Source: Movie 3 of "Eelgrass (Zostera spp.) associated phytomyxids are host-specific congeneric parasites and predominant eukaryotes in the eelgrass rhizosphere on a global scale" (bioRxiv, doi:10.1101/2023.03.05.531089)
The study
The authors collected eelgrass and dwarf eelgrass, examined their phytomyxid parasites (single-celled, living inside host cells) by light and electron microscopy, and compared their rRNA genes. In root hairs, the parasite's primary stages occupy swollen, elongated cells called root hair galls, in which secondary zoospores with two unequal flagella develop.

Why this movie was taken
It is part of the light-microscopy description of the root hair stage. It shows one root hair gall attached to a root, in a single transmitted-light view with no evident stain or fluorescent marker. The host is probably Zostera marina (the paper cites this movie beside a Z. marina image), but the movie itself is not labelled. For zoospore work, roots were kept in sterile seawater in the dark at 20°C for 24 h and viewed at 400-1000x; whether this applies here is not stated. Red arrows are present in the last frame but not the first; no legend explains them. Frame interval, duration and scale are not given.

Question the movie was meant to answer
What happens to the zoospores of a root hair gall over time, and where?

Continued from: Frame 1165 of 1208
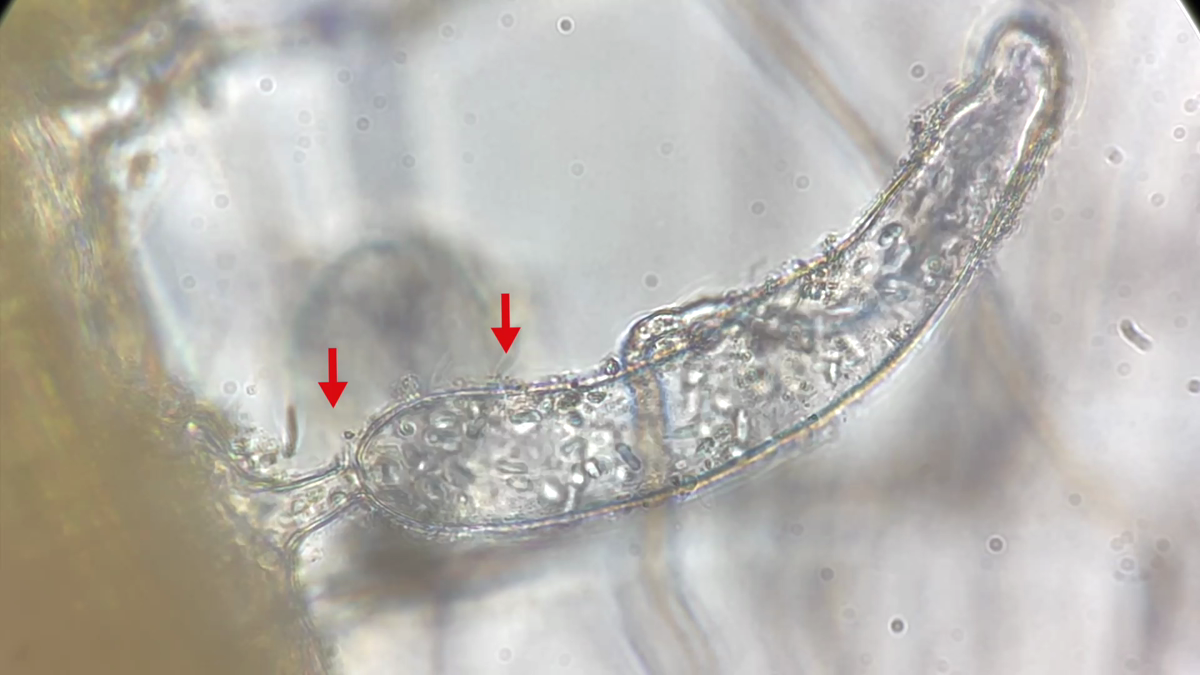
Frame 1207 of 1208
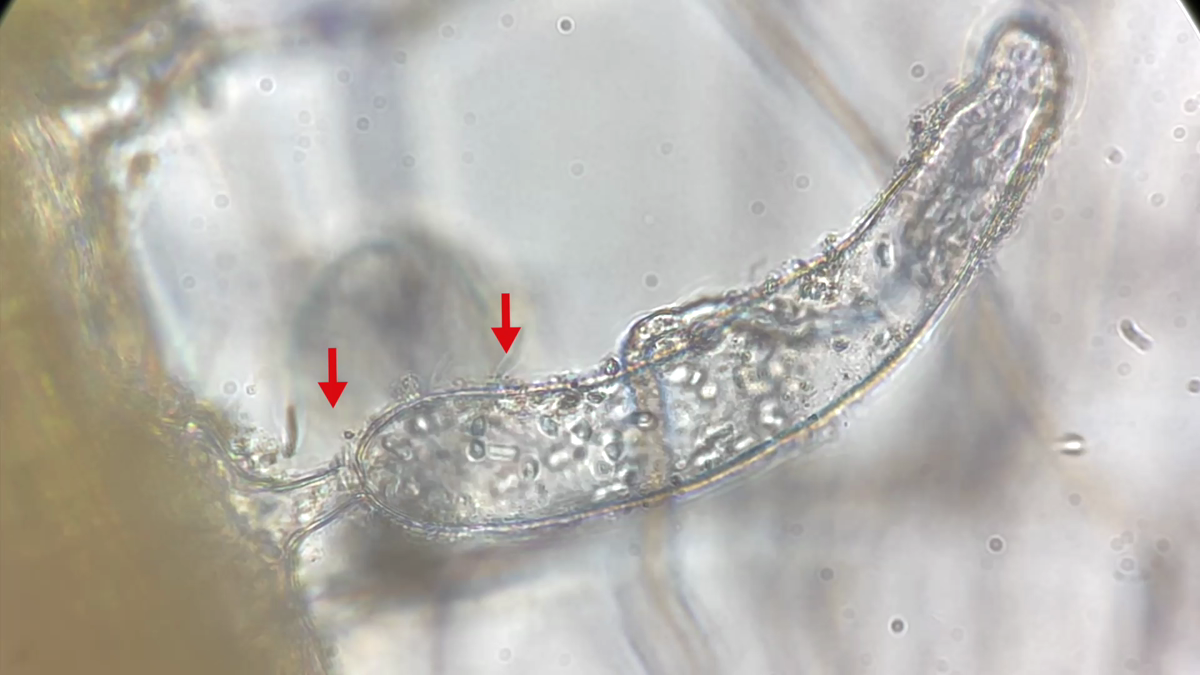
The zoospores keep swimming to the end of the movie, while release pauses: the flank, the neck corner and the opposite wall all stay bare. The tangle at the bend breaks up and re-forms, then leaves a clear pocket with one elongated body beside the fixed granular cluster, while zoospores stay packed in the distal arm. A dark, defocused cell passes the flank exit at frame 1189 without stopping, and a bright one ends up on the far side of the gall; both could be free zoospores.

Overall, the movie shows a mature, motile brood leaving its gall slowly through small openings in the wall. About twenty zoospore-sized cells came away: six at the flank arrow, about eight at the neck and about eight from an unmarked place on the opposite wall. At the flank, cells could be seen pinched in the wall with part inside and part outside, so outward passage through a narrow pore is well supported.

The gall ends wide and still populated, but not unchanged. Contrast from moving bodies fell by about half in the basal part and about a quarter in the distal arm, with the wall equally sharp, so fewer zoospores may be swimming in the focal plane, or more may have stopped. I saw none move into the root.

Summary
In related phytomyxids, a plasmodium in the root hair divides into sporangia that yield flagellated secondary zoospores, which can swim free in the host cell's lumen [PMC7596292]. Here that work was probably finished at the start: the swollen root hair held separate oval bodies (frame 1) that changed place throughout the gall while wall and granular clusters stayed fixed (frames 1-31). At frame 34 the recording brightens abruptly and the zoospores then change places faster per frame, so playback probably changed; true speed and elapsed time are unknown.

Zoospores left singly through fixed places in the wall. At the flank arrow, a cell that was already outside swam off at about frame 70, and five more emerged and left at about frames 260, 346, 610, 815 and 1150. In several of these, a body against the inner face, a thread through the wall and a cap outside were seen together (for example frames 499-526, 715-730 and 1045-1084), with the outer part growing as the inner part shrank. About eight more left from the corner between gall and neck (for example frames 445-490, 625-634, 697-715, 916-940), and about eight from an unmarked place on the opposite wall near the neck end (for example frames 94-103, 550-560, 907-958, 1156). After that no exit occurred, and the gall ended wide, unburst and still populated.

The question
The zoospores swim inside the gall and leave it one at a time into the surrounding water, through at least three small openings in its basal part: the two arrowed places, at the flank and the neck corner, and one on the opposite wall. The flank pore is the best supported, because cells are seen pinched within the wall. At the neck, cells seem to come from its gall-ward end. Some bodies near the exits were visitors (frames 286, 766, 781, 1105), and a motile cell looped near the flank lobe (frames 679-706). Most zoospores were still inside at the end. None was seen to enter the root, though the opaque root would hide this.

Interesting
1. The pore, not maturity or swimming, probably limits release. Zoospores inside change places within three frames, yet each flank exit held a cell at the wall for roughly 60-100 frames, and the next cap grew only after the last cell had gone. Fairly sure. Long idle periods between exits (frames 352-499) suggest that finding or entering the pore also takes time. Test by tracking cells near the inner face at high speed and by measuring pore width with electron microscopy.

2. The same few places are used again and again. They could be made by the parasite, by sporangia attached to the wall, or by damage from epibionts. Polymyxa has conspicuous discharge tubes [PMC7756720]; no projecting tube is visible here. Unsure which. Test with electron microscopy of the wall at the exits and with galls at earlier stages.

3. Contrast from moving bodies fell by about half in the basal part and about a quarter in the distal arm between early and late parts, while the wall stayed equally sharp. About twenty seen exits may not account for all of this; unseen exits above or below the focal plane, cells that stopped, or cells that settled are possible. Low confidence in the cause. Test by counting zoospores in 3D over time.

